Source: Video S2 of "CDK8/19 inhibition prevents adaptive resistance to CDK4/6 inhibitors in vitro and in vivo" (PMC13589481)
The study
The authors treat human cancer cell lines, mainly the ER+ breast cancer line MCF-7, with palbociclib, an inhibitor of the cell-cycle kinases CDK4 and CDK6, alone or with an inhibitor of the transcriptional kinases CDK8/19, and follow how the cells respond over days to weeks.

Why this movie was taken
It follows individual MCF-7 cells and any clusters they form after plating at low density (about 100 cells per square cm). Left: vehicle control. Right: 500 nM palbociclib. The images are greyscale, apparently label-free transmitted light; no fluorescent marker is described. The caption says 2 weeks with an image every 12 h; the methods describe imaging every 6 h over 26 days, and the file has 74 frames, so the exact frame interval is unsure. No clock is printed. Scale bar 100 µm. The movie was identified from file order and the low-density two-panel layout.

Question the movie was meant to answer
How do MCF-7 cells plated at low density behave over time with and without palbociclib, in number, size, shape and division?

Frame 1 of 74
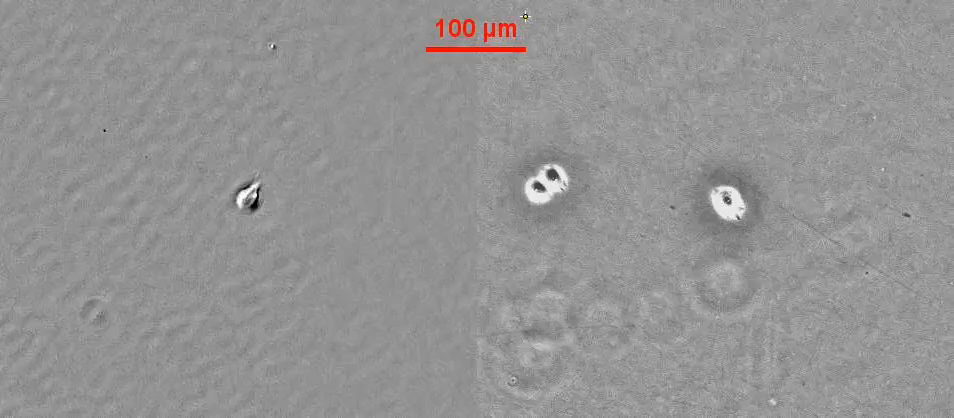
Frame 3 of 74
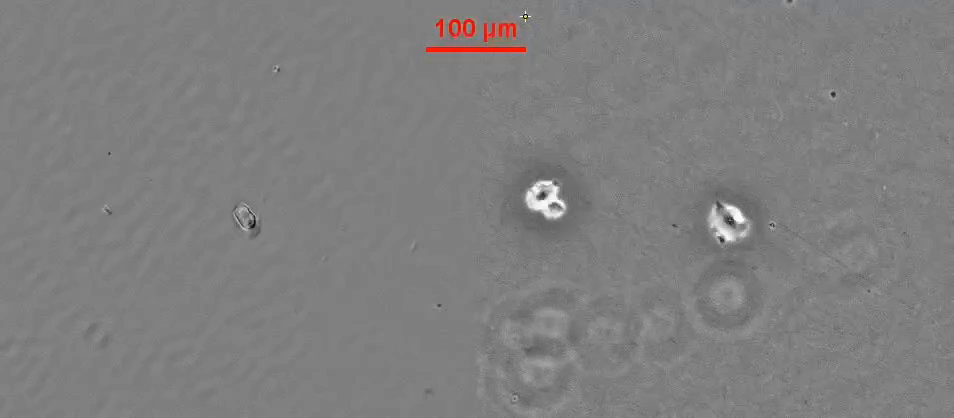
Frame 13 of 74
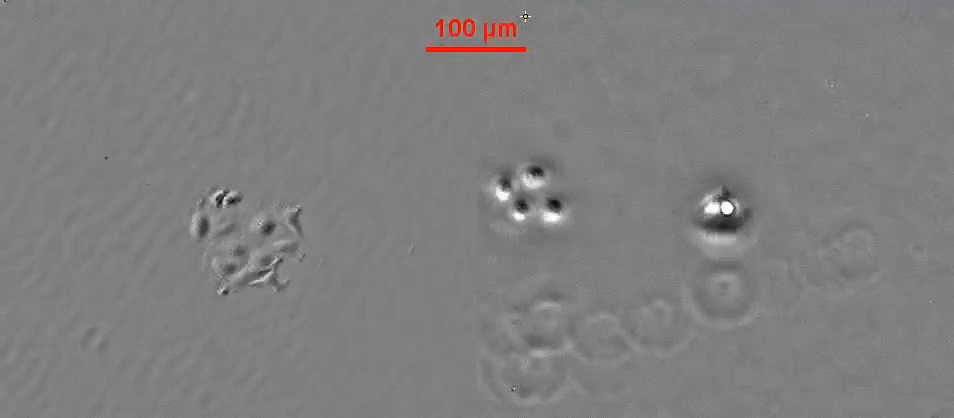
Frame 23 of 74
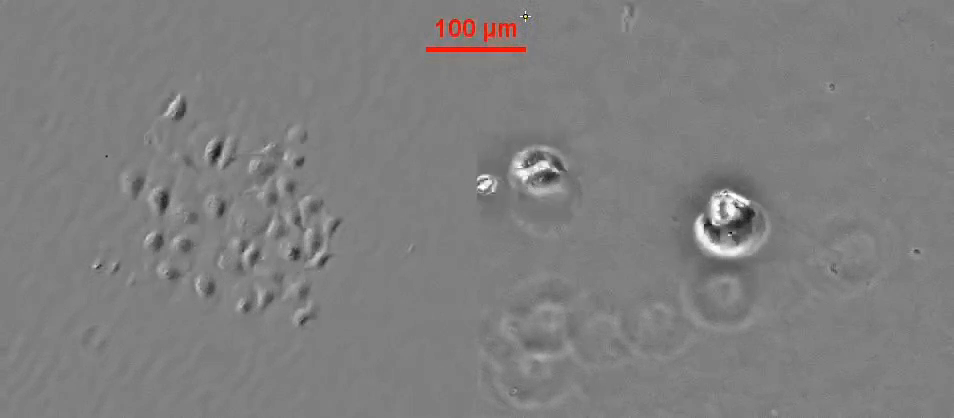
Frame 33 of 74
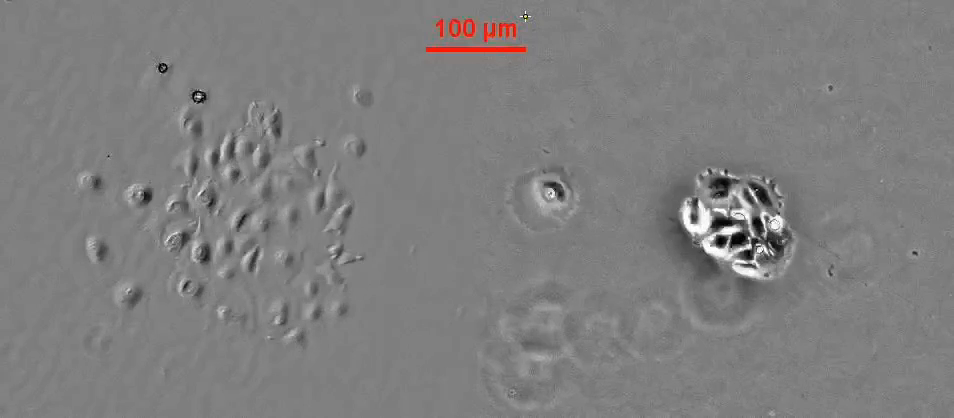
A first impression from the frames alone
In the same drug, the lineage that scattered stopped and dwindled, while the lineage that stayed packed kept growing. Frames: the pair becomes four cells by frame 5. They sit apart as separate bodies by frames 13-15 and fall to one undivided survivor by frame 33. The other body never disperses, shows about ten compartments by frame 33 and is about 395 µm wide at frame 74. Established: palbociclib needs Rb to arrest cells, and CDK2 activity can bypass the arrest. Inference: contact itself, through E-cadherin or locally shared growth factors, may support escape, so cohesion could predict outcome before proliferation is visible. Only two treated lineages are available, and a pre-existing genetic or CDK2 difference explains them equally well.

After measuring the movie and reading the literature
Two drug-treated clones differed; early contact unproven
Under palbociclib one of two breast cancer lineages in view grew into a tight colony while the other stopped at four cells and dwindled; the four failing cells had first been touching, so this movie does not show that early contact leads to escape.

What cannot be tested comes first. Whether contact predicts escape from palbociclib needs many founders, and whether it causes escape needs contact to be altered. This movie has two treated lineages and no marker, and the other movie shows only dense cultures.

The contrast itself is seen. One of two treated lineages grows into a compact colony, from about 2,400 µm2 at frame 13 to about 73,000 µm2 and 403 µm wide at frame 74. The other goes from two to four cells by frames 4-5, shows no further division, and is down to one by frame 33. Two of its three losses were cells that rounded and vanished in view; the third was cut by the panel edge, and its fate is unknown.

The order of events does not fit a simple contact story. All four failing cells touched at frames 4-5, with centres 12-17 µm apart, and opened to 29-38 µm only by frames 15-16, after their number had stopped rising. Two later came back beside each other and neither visibly divided. Early touching was thus not sufficient in this one lineage.

Three points go against my reading. The winning founder shows one dark centre at frame 1, but its area there is 899 µm2 against 1,157 for both cells of the pair, and the two are equal by frame 3, when a second lobe is visible. It may have been a stacked doublet, so I withdraw the claim that it began alone. It also stayed compact afterwards. And the failing cells ended mostly further apart than the dividing vehicle cells, which weakens the vehicle comparison.

The simplest account remains that founders differ in drug response. The authors found about 100-fold fewer proliferating clusters than in control, growing at different rates (Figure S2A). A failing neighbour is then expected, and the field was presumably picked for its growing cluster (inference). Arrest may itself lead cells to flatten and part. Neighbour effects are not excluded: the drug acted more strongly at low density, and adaptation failed when cells were replated every five days, which the authors relate to loss of pseudo-senescent cells (Figure 4E).

Nearest in print, besides the source, is a cisplatin study in which sisters shared fate for reasons not explained by proximity (PMC6299096). Density-dependent cloning is common and attributed to soluble factors (PMC7597001). I found nothing on sister contact and palbociclib escape in title and abstract searches.

Verdict: the contrast is real and the uneven clone fate is the paper's own finding. Cohesion as a predictor or cause is not supported by one lineage of each kind. Scoring sister spacing across the authors' full imaging set would test it.

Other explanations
(A) Contact or cohesion promotes escape. FOR: 1 of 1 growing lineage is compact from about frames 10-11 and possibly from frame 3; low density and repeated replating both work against adaptation in the paper, though the authors relate replating to loss of pseudo-senescent cells. AGAINST: 4 of 4 failing cells touched at frames 4-5 and stopped; the two that came back together did not divide. Early touching was therefore not sufficient in 1 of 1 lineage; sustained contact is untested. About 12%.
(B) Arrest leads to spreading apart (reverse direction; a contributor rather than an exclusive alternative). FOR: number stops at frames 4-5, spacing opens at 8-16, cells become wide and flat. AGAINST: vehicle cells also spread while dividing; no marker of arrest. About 40% that it contributes.
(C) Crop, detachment or focus accounts for the decline. FOR: 1 of 3 losses is at the panel edge. AGAINST: 2 of 3 are inside the field, and the survivor is in view without dividing. About 5%.
(D) Local difference in medium or surface. AGAINST: founders are less than 200 µm apart. About 5%.
Remainder about 3% unassigned.

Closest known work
Nearest: PMC13589481 (source, opened): same assay and same uneven clone fates; does not relate them to sister contact in what I read.
PMC6299096 (opened by keyword): cisplatin-treated colon cancer lineages; sisters share fate, unrelated cells at similar distances do not. Same question, different drug and cell type.
PMC7597001 (opened by keyword): 28 of 50 cancer lines grow clones better at higher seeding, attributed to soluble factors; population level, no palbociclib in the passages read.
PMC9122823 (not opened, abstract opening only): E-cadherin loss inhibits the cell cycle in lobular breast cancer.
Left as new: only a description of spacing over time in one failing lineage, n = 1. Searches 14-16, 19-21, 27, 28 found no paper on sister contact and palbociclib escape (titles and abstracts only).

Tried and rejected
My first conclusion that the winning founder was a lone cell: withdrawn after measuring its area, which matches that of the two-cell pair at frame 3. Automatic spot counting of the pair: halos and compression blocks gave false peaks; replaced by hand-seeded centres. First version of that script returned nothing. Area by intensity threshold falls when halos fade (frames 7-10), so only frames 1-5 were used for founder size. Video S1 as a repeat: unsuitable. Late contact with the survivor: too few frames. Vehicle cell counts: background hits, used only for approximate spacing.

